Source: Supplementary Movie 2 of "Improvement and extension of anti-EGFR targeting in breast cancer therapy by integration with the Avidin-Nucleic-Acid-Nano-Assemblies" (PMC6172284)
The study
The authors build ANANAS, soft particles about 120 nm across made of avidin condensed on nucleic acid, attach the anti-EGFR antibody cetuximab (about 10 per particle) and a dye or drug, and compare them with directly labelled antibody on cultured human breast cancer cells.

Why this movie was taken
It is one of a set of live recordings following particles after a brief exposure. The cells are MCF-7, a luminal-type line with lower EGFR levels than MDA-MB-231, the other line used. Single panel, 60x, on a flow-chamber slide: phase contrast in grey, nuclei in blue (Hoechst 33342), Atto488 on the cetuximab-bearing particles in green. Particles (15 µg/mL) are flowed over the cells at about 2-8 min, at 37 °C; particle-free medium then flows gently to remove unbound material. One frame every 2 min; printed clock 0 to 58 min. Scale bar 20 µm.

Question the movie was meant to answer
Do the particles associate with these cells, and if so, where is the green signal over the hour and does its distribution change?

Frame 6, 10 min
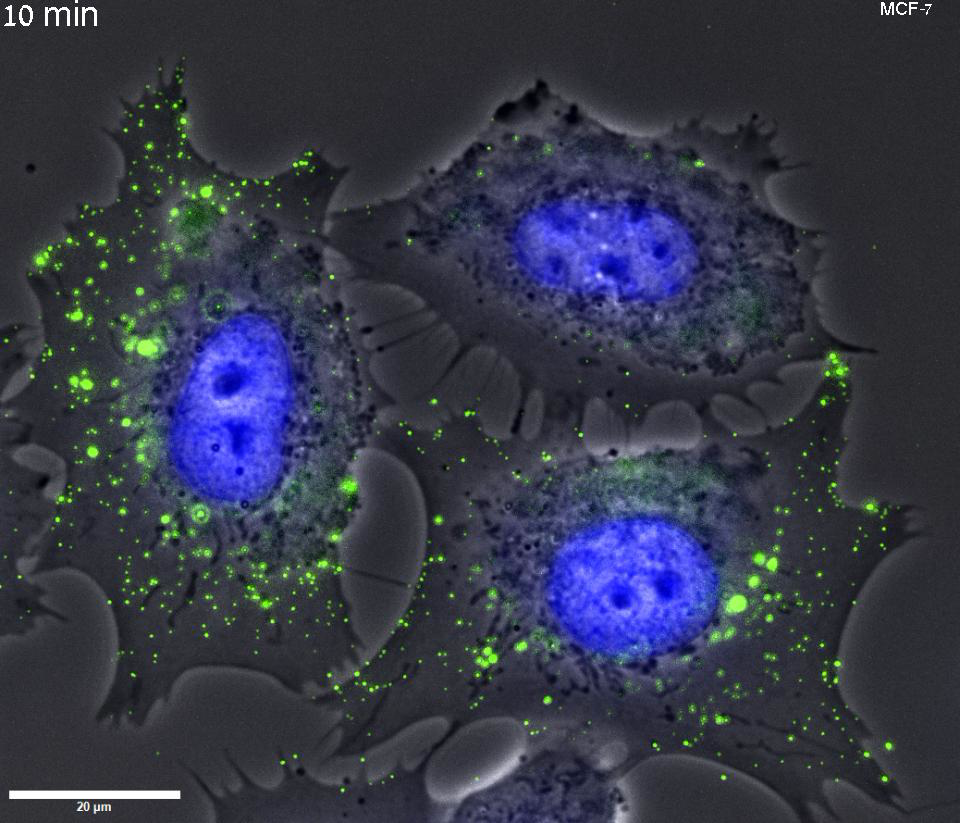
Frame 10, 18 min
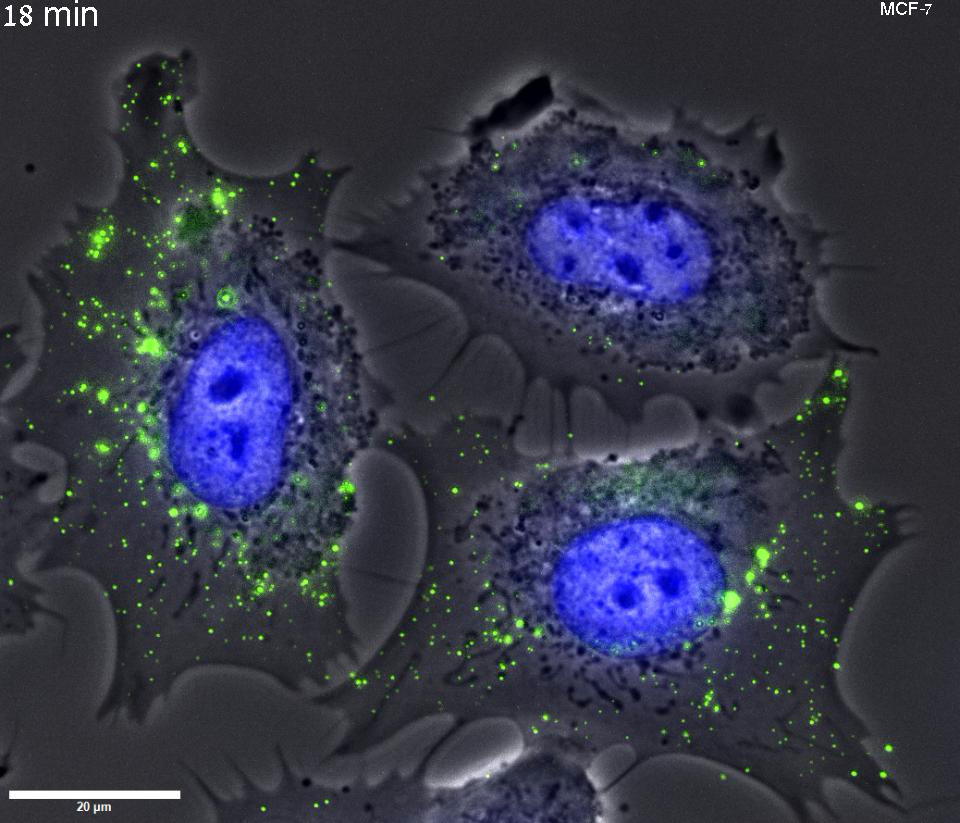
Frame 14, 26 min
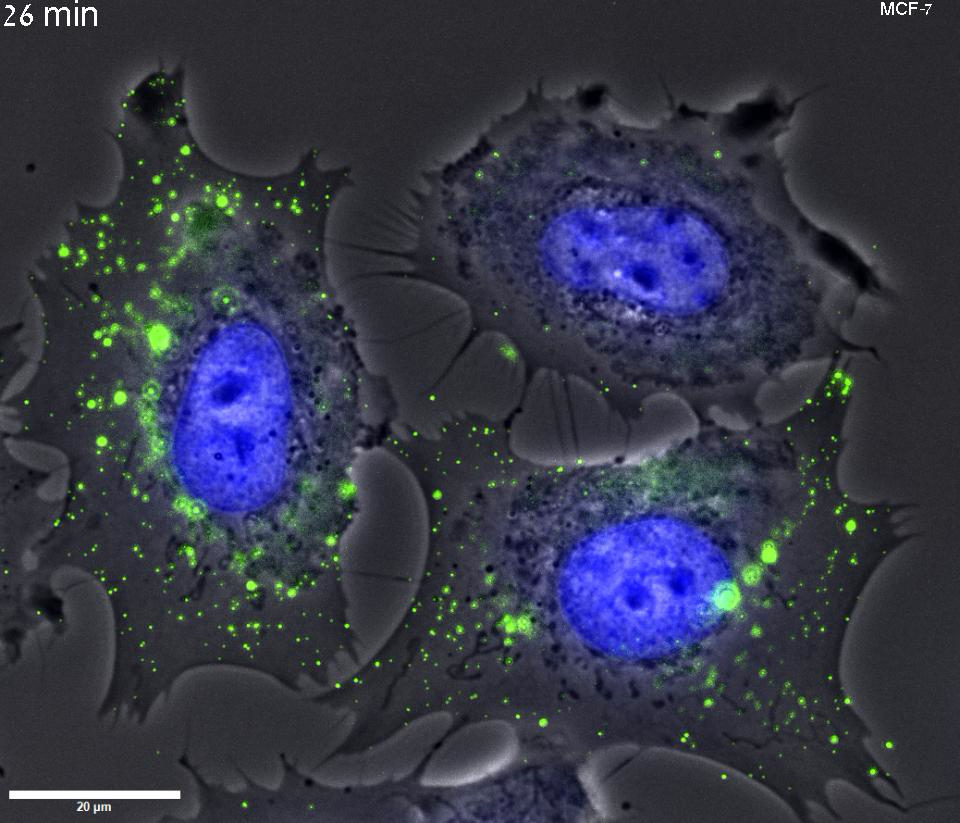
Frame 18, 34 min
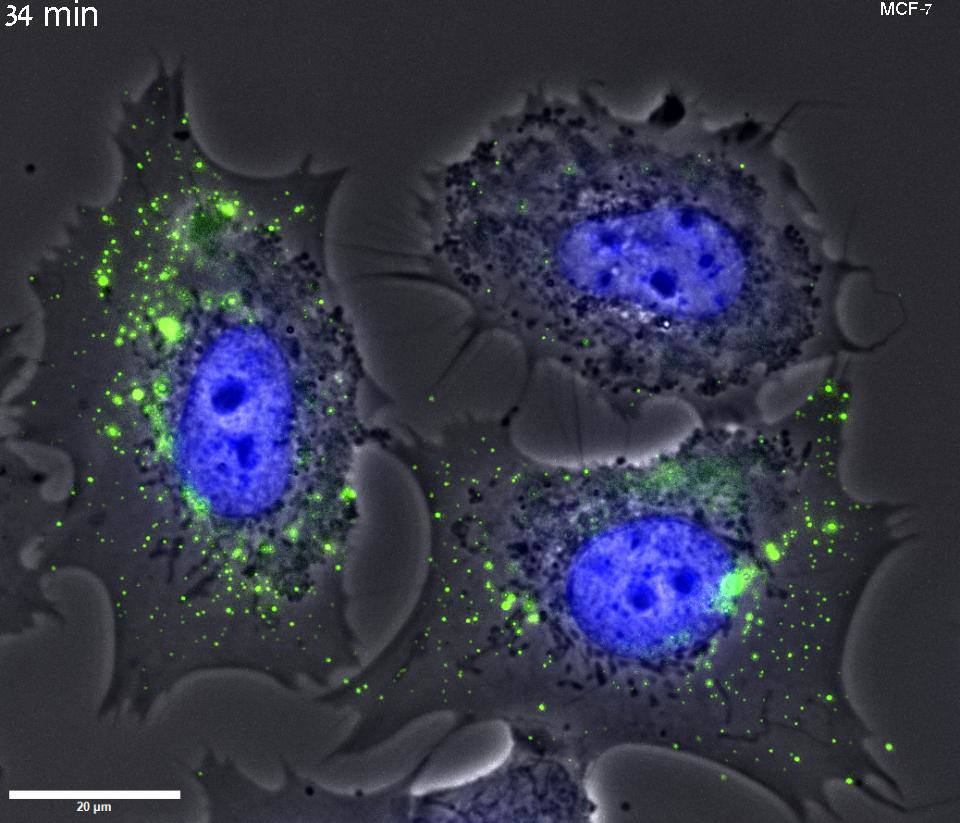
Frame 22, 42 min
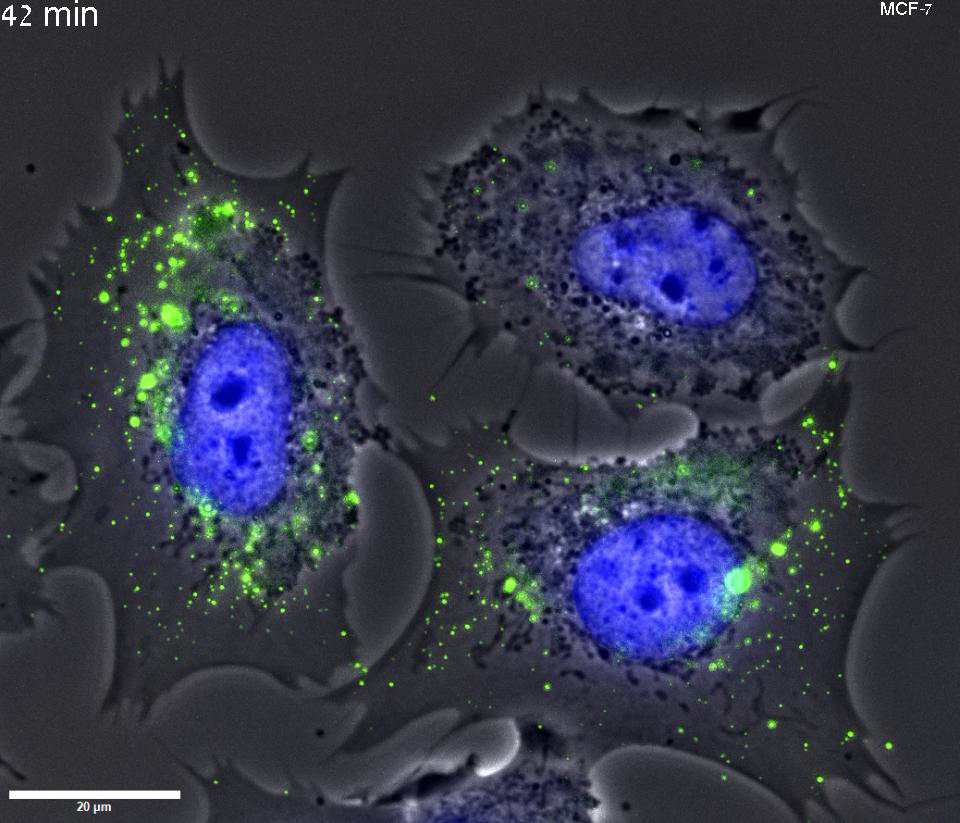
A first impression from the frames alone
The two cells with strong ruffling are the two with few particles. Seen: the upper cell repeatedly throws up phase-dark folds and the fourth cell folds strongly from about 42-48 min. Both carry few Atto488 spots where visible. The left and lower cells carry many spots and show much quieter margins after 10 min. Established: EGFR signalling promotes actin ruffling and cetuximab blocks ligand binding. Inference: bound particles may quieten the edge; ruffling cells may have internalised or lost surface EGFR; or ruffling and binding may both follow another cell state. With four cells, one only partly in view, this may be chance.

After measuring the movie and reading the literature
Particle-loaded cells can still ruffle
Neighbouring breast cancer cells caught very different numbers of antibody-coated particles, but a heavy load did not rule out edge ruffling: three of the four loaded cells that could be judged, in three movies, still ruffled.

What could not be tested comes first: no surface-EGFR stain, no free-cetuximab or mock-wash control on MCF-7, and too few cells for statistics. The claim below covers only the cells counted.

The first reader saw that two cells with folding edges carried few cetuximab particles, while two quieter cells carried many, and asked whether bound particles calm the edge.

Unequal load is real in the three scorable cells. At 10 min the left, lower and upper cells carry 196, 150 and 13 spots, about a tenfold density gap that lasts to 58 min. The fourth cell folds strongly at 42-48 min, but its small, thick, out-of-focus visible part cannot be classed for load.

The ruffling half holds only in part. I scored phase-dark folds at free margins in the blue channel, readable through the green flood. After wash-out the poor upper cell does have more fold than either loaded cell in every period, and the lower loaded cell is quiet; these count for the first reader. Yet the loaded left cell is not quiet. It ruffled most before and during exposure (28.6 against 3.2 um2 for the upper cell), collapsed at wash-out, and ruffled again at 18-30 min, up to 21 um2, with particles in place. The comparison began at frame 6, just after the left cell's largest folds had collapsed. That collapse coincides with a medium exchange and contact retraction, so neither blockade nor handling can be singled out.

In Movie 1 the most spot-rich MDA-MB-231 cell ruffles for the hour. In Movie 5 a loaded MCF-7 cell folds at its corners, and its poor neighbour is ruffled too. In total 3 of 4 judged loaded cells ruffle, and 2 of 2 poor ones. High load therefore does not abolish ruffling, although a weak inverse trend is not excluded. With untargeted particles, 1 of 3 nearly particle-free MCF-7 cells folds and 2 are quiet, so edges differ without particle load.

The simplest account, about 75% likely, is two separate cell-to-cell differences: capture, perhaps reflecting surface EGFR (untested), and episodic ruffling. Left and upper folds rise together at 18-30 min, but 3 of 24 circular shifts match that correlation.

Fig. 4c shows this field and Fig. 3d uneven MCF-7 labelling, without discussing ruffling in the passages read. The nearest known paper opened, PMC8945370, relates cetuximab-particle uptake to variable EGFR density; PMC6538724 covers variable dose between cells. Nothing new is established.

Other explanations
1. Bound cetuximab particles partly quieten the edge (about 8%). For: left folds drop from 34 to 2 um2 across 8-10 min, and the left mean falls from 28.6 before wash-out to 5.9 afterwards while the upper rises from 3.2 to 10.8. Against: left folds return to 14-21 um2 at 18-26 min with spots still present; the loaded Movie 1 cell does not calm; the drop coincides with medium exchange and contact retraction.
2. Ruffling cells had lost or internalised surface EGFR, or ruffling and binding share a cell state (about 7%). For: 2 of 2 poor cells ruffle. Against: the left cell ruffled most just before binding most. No receptor stain.
3. Shared flow or medium stimulus sets ruffle timing (about 35% as a contributor, not exclusive; does not explain load). For: left and upper rise together at 18-30 min, r = 0.54; binding buffer is then replaced by flow. Against: 3 of 24 circular shifts reach that r.
4. Geometry, thickness or shielding lowers capture on the upper cell (about 15% for part of the gap, not exclusive). Its area is only 25% smaller than the left cell's, against a roughly tenfold density gap.
5. Saturation or bleaching explains the load gap (under 5%): all cells share each frame and the gap is stable.

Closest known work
Nearest, opened by passages: PMC8945370, cetuximab-coated silica particles and EGFR counts on MCF-7, MDA-MB-231 and MDA-MB-468; receptor density varies between and within cells and relates to uptake. Differs: variability between cells is plotted for MDA-MB-468, MCF-7 EGFR was not above control, and ruffling is absent from the passages read.
PMC6538724 (opened by passages): over-dispersed nanoparticle dose between cells, modelled from cell area and endosome number. Differs: untargeted quantum dots; area alone would not give this gap.
PMC5601125 (opened by passages): trastuzumab induces circular dorsal ruffles in ErbB2-overexpressing breast cancer cells, so a receptor antibody need not calm membrane. Differs: receptor and antibody.
PMC3459943 (not opened; abstract opening): EGF rapidly increases ruffling in live MKN1 cells.
PMC1972531 (not opened; abstract opening): time-lapse analysis of ruffling in MCF-7 variants.
Left as new: nothing established.

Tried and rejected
Whole-cell dark-blob scoring mixed in a fifth cell and organelles; replaced by free-margin zones at three thresholds. The most permissive threshold also picks up static thin margin (lower cell 14-27 um2), so the mid one is quoted. The dust-speck drift test used the wrong window and is discarded. The Movie 3 fold metric is dominated by constant cell body and organelles; only visual reading is used. The same contamination affects the small Movie 1 cell and the poor Movie 5 cell, and the Movie 1 rise (49-52 to 108-153 um2) crosses the same wash step, so it shows persistence, not stimulation. Left-upper synchrony failed the circular-shift check. Zones were hand-drawn and unblinded.

